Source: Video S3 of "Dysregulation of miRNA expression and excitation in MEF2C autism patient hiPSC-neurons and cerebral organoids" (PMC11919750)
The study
The authors make cerebrocortical neurons and cerebral organoids from human induced pluripotent stem cells carrying mutations in the transcription factor MEF2C (MEF2C haploinsufficiency syndrome, MHS, a form of autism/intellectual disability), compare them with controls, and test the NMDA receptor antagonist NitroSynapsin.

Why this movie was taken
It is the drug-treatment recording in a set that also has a control and an MHS movie. A 2D culture of MHS neurons and astrocytes is loaded with Fluo-4, a dye that gets brighter when intracellular calcium rises. 10 µM NitroSynapsin is applied; the moment of application is not stated, and which patient line is shown is not stated. Single panel in false colour, apparently from dark blue (dim) through purple, red and orange to yellow-white (bright). Imaging is described as 40X oil, 33 frames per second; the real time between movie frames is not certain. No clock is printed. Scale bar 20 µm.

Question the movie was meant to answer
What is the spontaneous calcium activity in this MHS culture, and does it differ with NitroSynapsin?

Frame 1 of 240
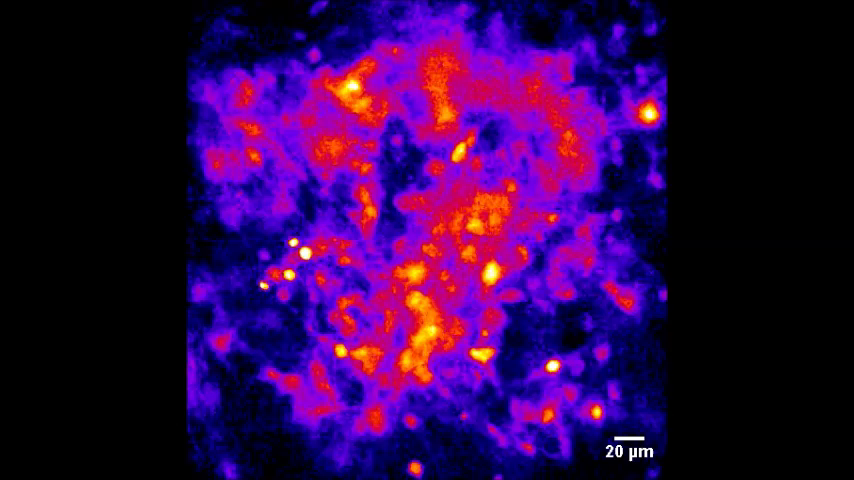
This culture is a network of human MHS neurons growing with astrocytes, and Fluo-4 reports the calcium in their cytoplasm. In a neuron, each burst of action potentials opens voltage-gated calcium channels, and glutamate from its partners adds entry through NMDA receptors. Pumps and exchangers then clear the calcium, so a burst normally appears as a fast rise and slower decay in the soma. Astrocytes usually give slower signals, largely from internal stores. MEF2C controls genes for neuronal differentiation and synapse balance; in other work, its partial loss shifts networks toward excess excitation. NitroSynapsin, related to memantine, preferentially blocks excessively open NMDA channels, so the test is whether damping that current quiets spontaneous firing.

Here the cells are crowded into a clump roughly 250 µm across, with compact, soma-sized bright bodies over a diffuse haze that is probably overlapping processes, astrocytes and out-of-focus cells. Resting fluorescence differs widely between cells, but Fluo-4 brightness also depends on dye loading and thickness, so bright cells are not necessarily active. The very bright, round bodies, about 5–8 µm wide, at the clump's edge could be small neurons with high calcium, or rounded, dying cells. One frame cannot show firing, or whether the drug is already present.

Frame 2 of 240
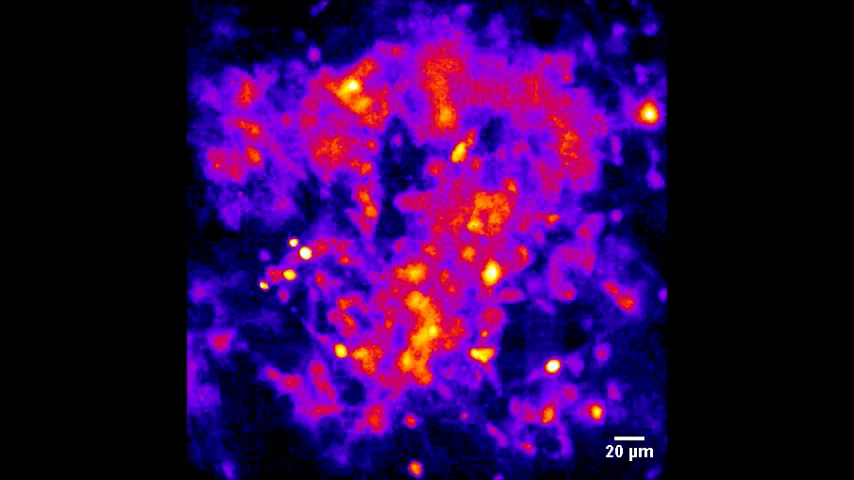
One soma is beginning to raise its calcium while the rest of the network stays at rest. It sits at the left margin of the clump's upper half, and its Fluo-4 signal lifts out of the surrounding haze in this single step, as a neuron would do if it fired or received a strong input. An astrocyte releasing calcium from stores could start the same way, and one step cannot settle which. The other somata, the haze and the very bright round bodies at the clump's edge keep nearly the same level, with small differences in both directions as expected from noise. A synchronous network burst would have lifted many somata together, and none is seen.

One frame is too short to credit NitroSynapsin with the quiet elsewhere. At the stated 33 frames per second it could span only about 30 ms, less than the decay of a typical somatic Fluo-4 transient, although the real interval is uncertain. A thin, straight process, probably a neurite, is now easier to see running outward from a bright soma at the clump's lower edge. It was probably already there and is only better resolved, since a neurite would not grow that far in one frame.

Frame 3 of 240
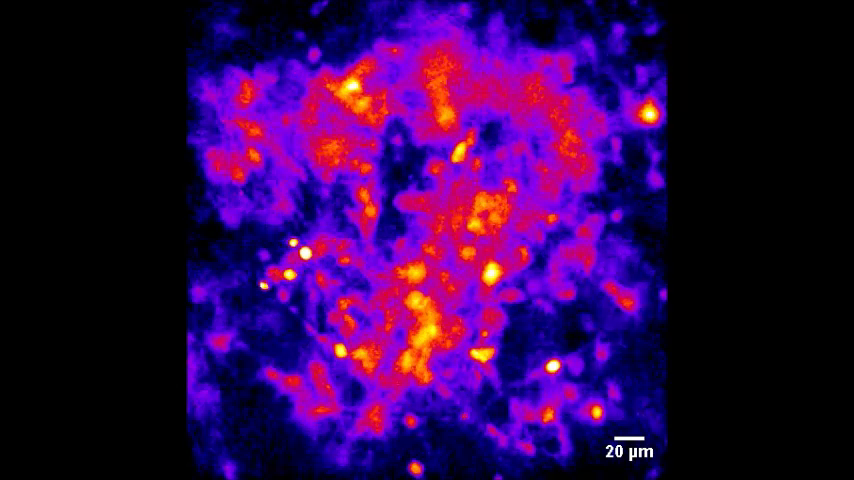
The soma at the left margin of the clump's upper half is now clearly in a calcium rise: over two steps its Fluo-4 signal has climbed to well over one and a half times its starting level. Calcium entry during firing could do this, with each step adding more than pumps remove, but store release is not excluded. Its immediate neighbours do not follow, so this is one cell acting alone, and neither a synchronous burst nor a spreading astrocyte wave is visible. The soma that bears the neurite at the clump's lower edge may also be creeping up, but so far by little more than the flicker.

Elsewhere the network stays at its resting level. The very bright round bodies hold steady, which fits a sustained high dye signal better than a transient caught near its peak, but three frames may be too few to see a decay, and the whitest ones may be too close to the top of the display range to show a further rise. The neurite keeps the same path, supporting the view that it was already there. Quiet in most cells cannot yet be attributed to NitroSynapsin.

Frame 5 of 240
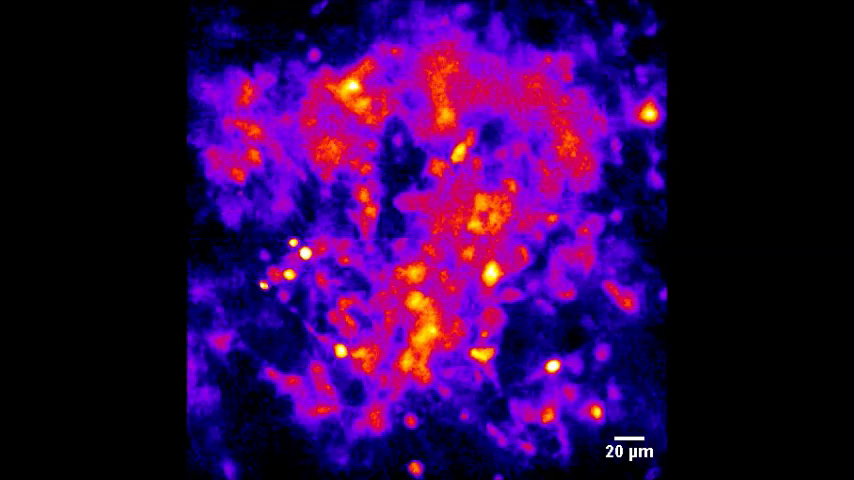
Scattered single cells are raising their calcium while the network as a whole stays near rest. The soma at the left margin of the clump's upper half has stopped climbing and holds a raised plateau. A soma-sized body just below the elongated bright cell, beside the dark gap in the clump's upper half, now brightens step by step, and so does the neurite-bearing soma at the lower edge. If these are neurons, a few action potentials or modest synaptic input could admit that much calcium; astrocytes releasing calcium from stores could look similar this early. In all three the change keeps one direction over several frames, which separates it from the patchy flicker elsewhere.

The active cells lie far apart and their neighbours do not rise with them, which argues against a synchronous burst or a travelling wave and fits asynchronous background activity. Cells in the loose group at the clump's lower left edge show no change beyond noise. The very bright round bodies remain steady, and nothing here yet separates a drug effect from ordinary sparse activity between bursts.

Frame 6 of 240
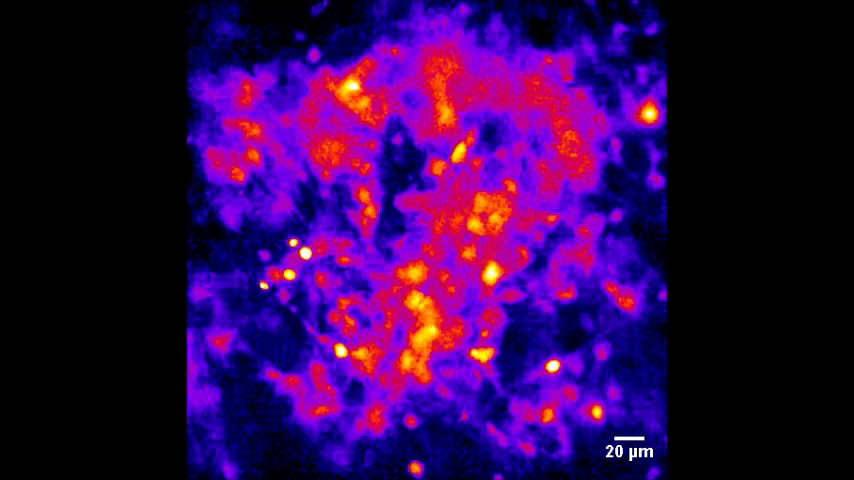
The few active cells keep their raised calcium, but the network has not joined them. The soma-sized body below the elongated bright cell gains a little more Fluo-4 signal, continuing its slow climb, so its rise is probably real calcium entry or store release. The neurite-bearing soma at the lower edge is also still edging up, and the soma at the left margin of the upper clump holds its plateau.

In the compact cell cluster at the clump's centre, one soma stands out more from its neighbours than at the start. Adjoining somata do not follow, so calcium is being admitted cell by cell and no burst has recruited the group. Dim haze beyond the clump's left edge shifts in patches, without an advancing front that would suggest an astrocyte wave.

The neurite keeps its course toward the group of very bright round bodies, but contact cannot be established. Those bodies do not change as the soma brightens, so no signal is seen passing between them, although the brightest could not show a further rise.

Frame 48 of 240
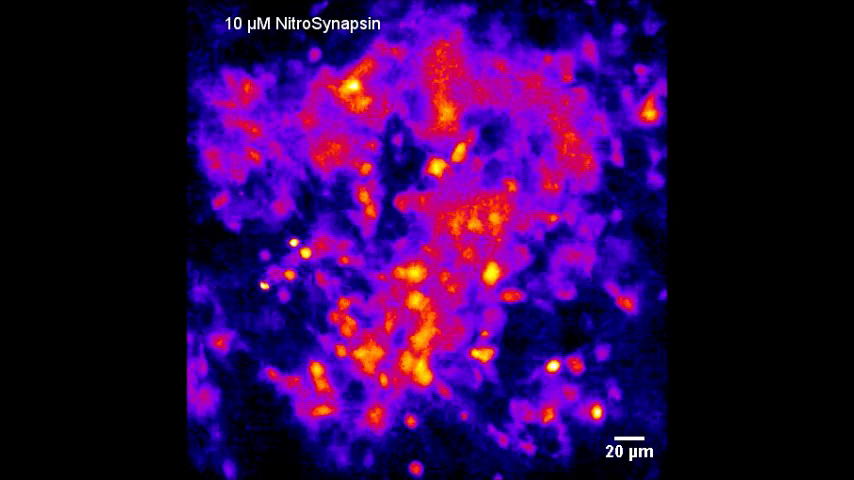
The network has fired one large shared calcium burst and is now nearly back to rest. It began abruptly at frames 15–16, when somata in the upper clump and the lower cluster jumped together within one or two frames over more than 150 µm. Far-left and right-edge cells followed by about frame 20, and cells at the lower margin by about frame 31, until roughly 70% of the tissue was above its resting level at frames 31–33. Near-simultaneous onset across such a distance fits synaptic recruitment better than a slow astrocyte wave, which could still have added to the later spread.

The whole clump then dims together, as pumps and exchangers would clear calcium after firing stops. This fall starts at about frame 34, before the NitroSynapsin label first appears at frame 37, so the burst's end cannot be credited to the drug unless application preceded the label. The paired somata at the lower left edge and the central cluster have lost most of their rise, and lower-right round bodies rose and fell modestly too. The soma below the elongated bright cell and one beside a lower-right round body remain above their starting level, so clearance is uneven. The neurite-bearing soma has fallen well below where it began, so its early brightness was itself a calcium elevation, unless it lost dye.

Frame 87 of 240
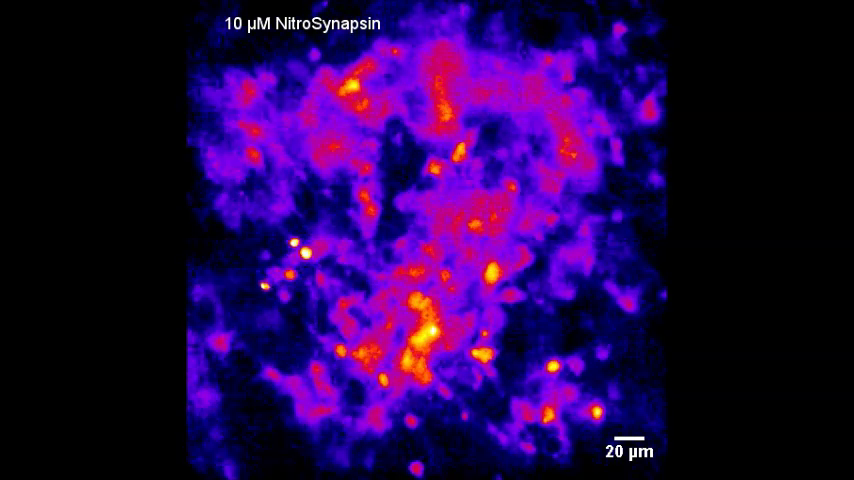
The network settles into a lower calcium state, interrupted by a small, partial event. Near frame 60 the neurite-bearing soma, one left-edge round body and a few upper-clump somata brighten within a few frames, and at frames 62–63 one soma midway along the lower cluster roughly doubles its Fluo-4 signal. Such abrupt starts fit firing or sudden calcium entry. This time most of the clump does not follow, so recruitment has fallen far short of the earlier burst.

The recoveries differ. The neurite-bearing soma has dropped again by now, while the mid-cluster soma stays high after its lower neighbour has dimmed, suggesting prolonged entry or release in that cell. Around them the central cluster, the soma above the long lower cluster, the paired lower-left somata, the isolated cell at the upper right and the cell beside the lower-right round body all continue to fall, as pumps and exchangers clear calcium.

The left-edge round bodies are not inert: one had dimmed and is bright again, and a neighbour has dimmed markedly overall with a brief partial recovery. NMDA-receptor block could limit recruitment in this way, but so could incomplete recovery of synapses after a large burst.

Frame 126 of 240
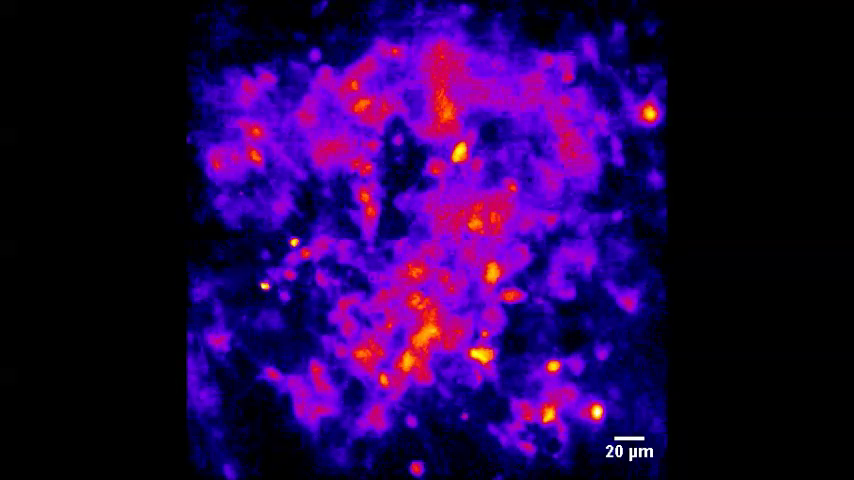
The network now shows uncoordinated activity, with individual cells rising and falling separately. The isolated cell at the upper right fires the clearest event: its Fluo-4 signal more than doubles between about frames 97 and 106 and has since been falling, a rise over several frames followed by slower clearance. A central-cluster soma steps up at about frame 97, and a second follows near frame 117. The elongated bright cell, the left-edge cells of the upper clump and a spindle-shaped soma right of the lower cluster gain more gradually. These starts are spread over some twenty frames and across the whole clump, so no shared input is apparent. They may mix neuronal firing with slower astrocyte or store-driven calcium.

Meanwhile the bright upper-left soma and the soma midway along the lower cluster fall, so the latter's prolonged elevation is reversing. The left-edge round body that dimmed and rebounded near frame 60 drops again while two neighbours stay bright. Its earlier rebound makes simple dye leak from a dying cell unlikely, and calcium clearance fits better.

Weaker NMDA-receptor recruitment could leave cells desynchronised like this, but that is a guess. The NitroSynapsin label disappears after frame 96, and whether this means washout is unknown.

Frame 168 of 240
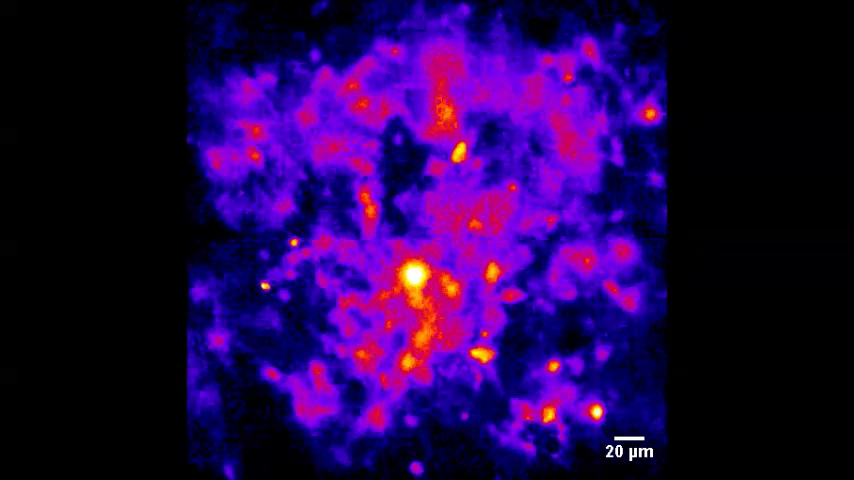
One neuron-sized cell has passed through a very large calcium elevation, and a separate local group has been active, while most of the network stays low. The soma above the long lower cluster climbs gradually from about frame 144, saturates the Fluo-4 display by about 159, peaks near 162 and is now starting down. A ramp over some fifteen frames, far slower than the one-to-two-frame jump of the first burst, suggests building store release or accumulating entry in a neuron or astrocyte; stress is also possible. The soma to its lower right peaks with it, by more than the glare alone probably explains.

Over 100 µm away, cells at the clump's right edge rise in turn: those at its lower side around frames 139–142, their neighbours a few frames later, with peaks spread from about 144 to 157. All are now declining. A staggered, slow spread over tens of micrometres fits astrocyte coupling or weak synaptic relay better than one shared burst. The central cluster and the isolated upper-right cell fall, so the latter's rise was reversible.

Activity is local here: only about 5% of the tissue rises at most, part of it glare. Reduced NMDA-receptor recruitment could fit, but strong single-cell responses clearly persist after the application label.

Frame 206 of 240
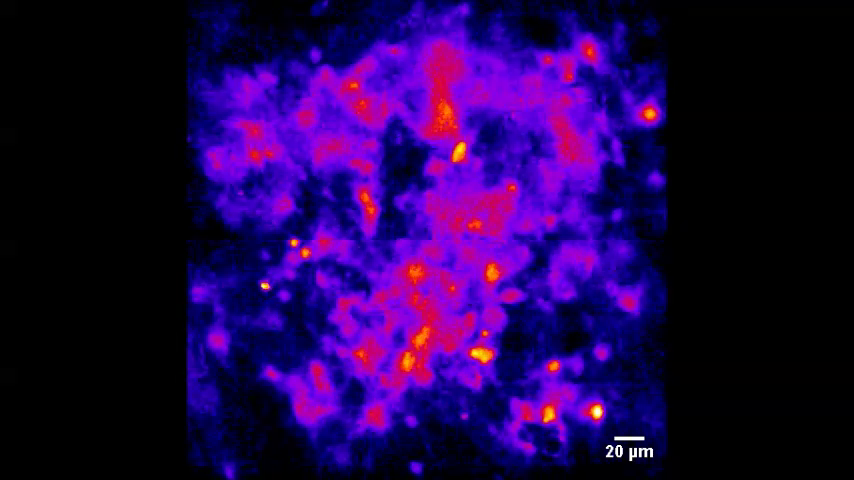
The local activity has largely subsided. The soma above the long lower cluster comes down smoothly from its display-saturating peak, halving its rise by about frame 182 and reaching a moderate, steady Fluo-4 level by about 199. Pumps and exchangers have probably cleared its calcium, making irreversible overload unlikely. The soma to its lower right and the right-edge cells fall over the same frames, so those elevations were reversible too. Another lower-cluster soma and one lower-right round body stay bright, so bleaching or focus loss alone is unlikely.

Two new local responses appear as these fade. The left-edge round body that had dropped brightens again within about three frames near frame 194. It has not moved and this is its second recovery, so it is probably a living cell that switches between low and high calcium. A cell at the clump's upper-right edge rises slowly to a plateau near frame 189, and a soma at the lower margin of the upper-left group roughly doubles by the end.

There is no network-wide rise. Reduced NMDA-receptor recruitment could explain such scattered, cell-by-cell activity, but so could a normal lull.

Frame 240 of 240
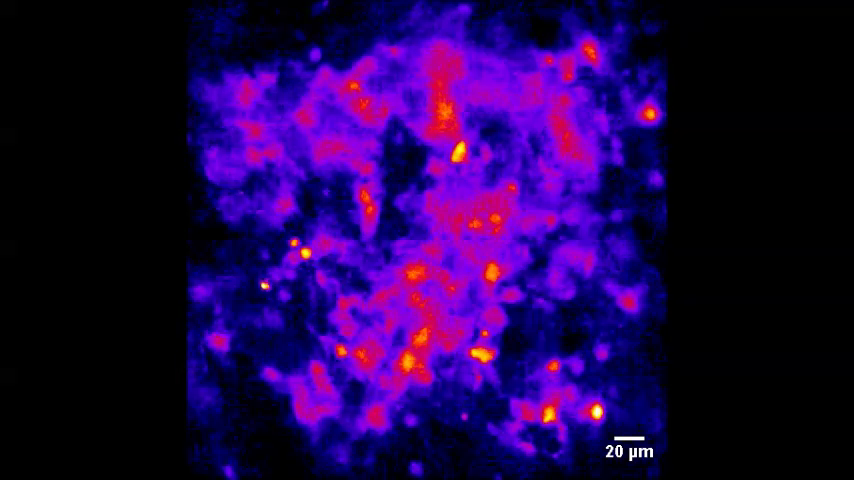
The network ends the movie with isolated cells active and no shared burst. The neurite-bearing soma, at the left margin of the lower cluster, more than doubles its Fluo-4 signal between about frames 221 and 227 and is already losing it, a fast rise and slower fall that look like a neuron's burst. The left-edge round body dips and then climbs over the same few frames, about 70 µm away and roughly where the neurite leads. The two also rose together near frame 60, so shared input or a connection is possible, but the round body's rise near frame 194 came without the soma, and coincidence is not excluded. A little later a central-cluster soma brightens beside one already raised, and a dim soma next to the elongated bright cell roughly doubles. Their immediate neighbours barely change.

The soma that had saturated the display stays moderate, so its recovery has lasted.

Across the movie, one network-wide burst gave way to scattered, largely reversible single-cell changes. NitroSynapsin may have weakened NMDA-receptor recruitment between neurons without abolishing calcium responses, but the burst was already fading when the label appeared, and one burst is too short a baseline for this movie alone to show that.

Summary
This network of human MHS neurons and astrocytes handles calcium in two opposing steps. Firing and glutamate receptors, or store release, raise it, and pumps and exchangers clear it, which Fluo-4 reports as brightening and dimming. In frames 1–6 a few separate somata were already rising while the network stayed at rest.

At frames 15–16 the clump fired a shared burst. Somata more than 150 µm apart jumped within one or two frames, recruitment grew to about 70% of the tissue by frames 31–33, and calcium then fell together from frame 34, nearing rest by 47. The NitroSynapsin label is present only on frames 37–96. A small partial event followed near frames 60–63, then single-cell rises at different times from frame 97. Right-edge cells rose one after another from about 139, and one soma ramped up, saturated the display near 162 and recovered by about 199. By 240 only isolated cells were active. If playback matches 33 frames per second, all this took about 7 s, but that is uncertain.

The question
Partly. Spontaneous activity is visible, and it changes from one network-wide burst before the label to sparse, local, largely reversible events after it, the widest involving about 5% of the tissue. The untreated MHS movie (Video S2) shows about 27 synchronous bursts in 600 frames, roughly one every 22 frames, and the control movie (Video S1) shows no bursts of that kind. A burst-free stretch of about 200 frames would therefore be unusual for an MHS culture like that one, if the frame intervals match. The authors' caption says excitability was normalised. Other human neuron–astrocyte co-cultures also lose network bursts under NMDA-receptor block (PMC11067005).

The movie cannot show that the drug caused the difference. The burst was already falling three frames before the label, partly in one abrupt step that could hide a cut, so its decay is not a drug effect unless application came before the label. One burst is a short baseline, this culture's burst lasted about three times as many frames as those in Video S2, bleaching may contribute, and there is no vehicle run or washout.

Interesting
1. Some cells switch abruptly between long high and low calcium states. The neurite-bearing soma jumps near frames 60 and 223 after long declines; a left-edge round body jumps near 60 and 194 and climbs again near 223; a lower-cluster soma jumps at 62–63 and stays raised for tens of frames. The switching is certain, the mechanism is not. Sustained depolarisation or store release could explain it, and simple dye loss cannot. Test with patch recording and store depletion.

2. The soma and the round body rise together twice, about 70 µm apart, roughly along the line of the neurite. This could be a connection or shared input. Confidence is low, since near frame 60 other cells rose too and near 194 the round body rose alone. Test by stimulating the soma, with and without NMDA- and AMPA-receptor blockers.

3. The two right-edge events differ. The first starts within a few frames as part of the burst; the second is staggered over about 7 frames, and fades slowly. This could mean weaker synaptic recruitment or an astrocyte contribution. Confidence is low to moderate, with one example of each. Test with an astrocyte-targeted calcium indicator and tetrodotoxin.

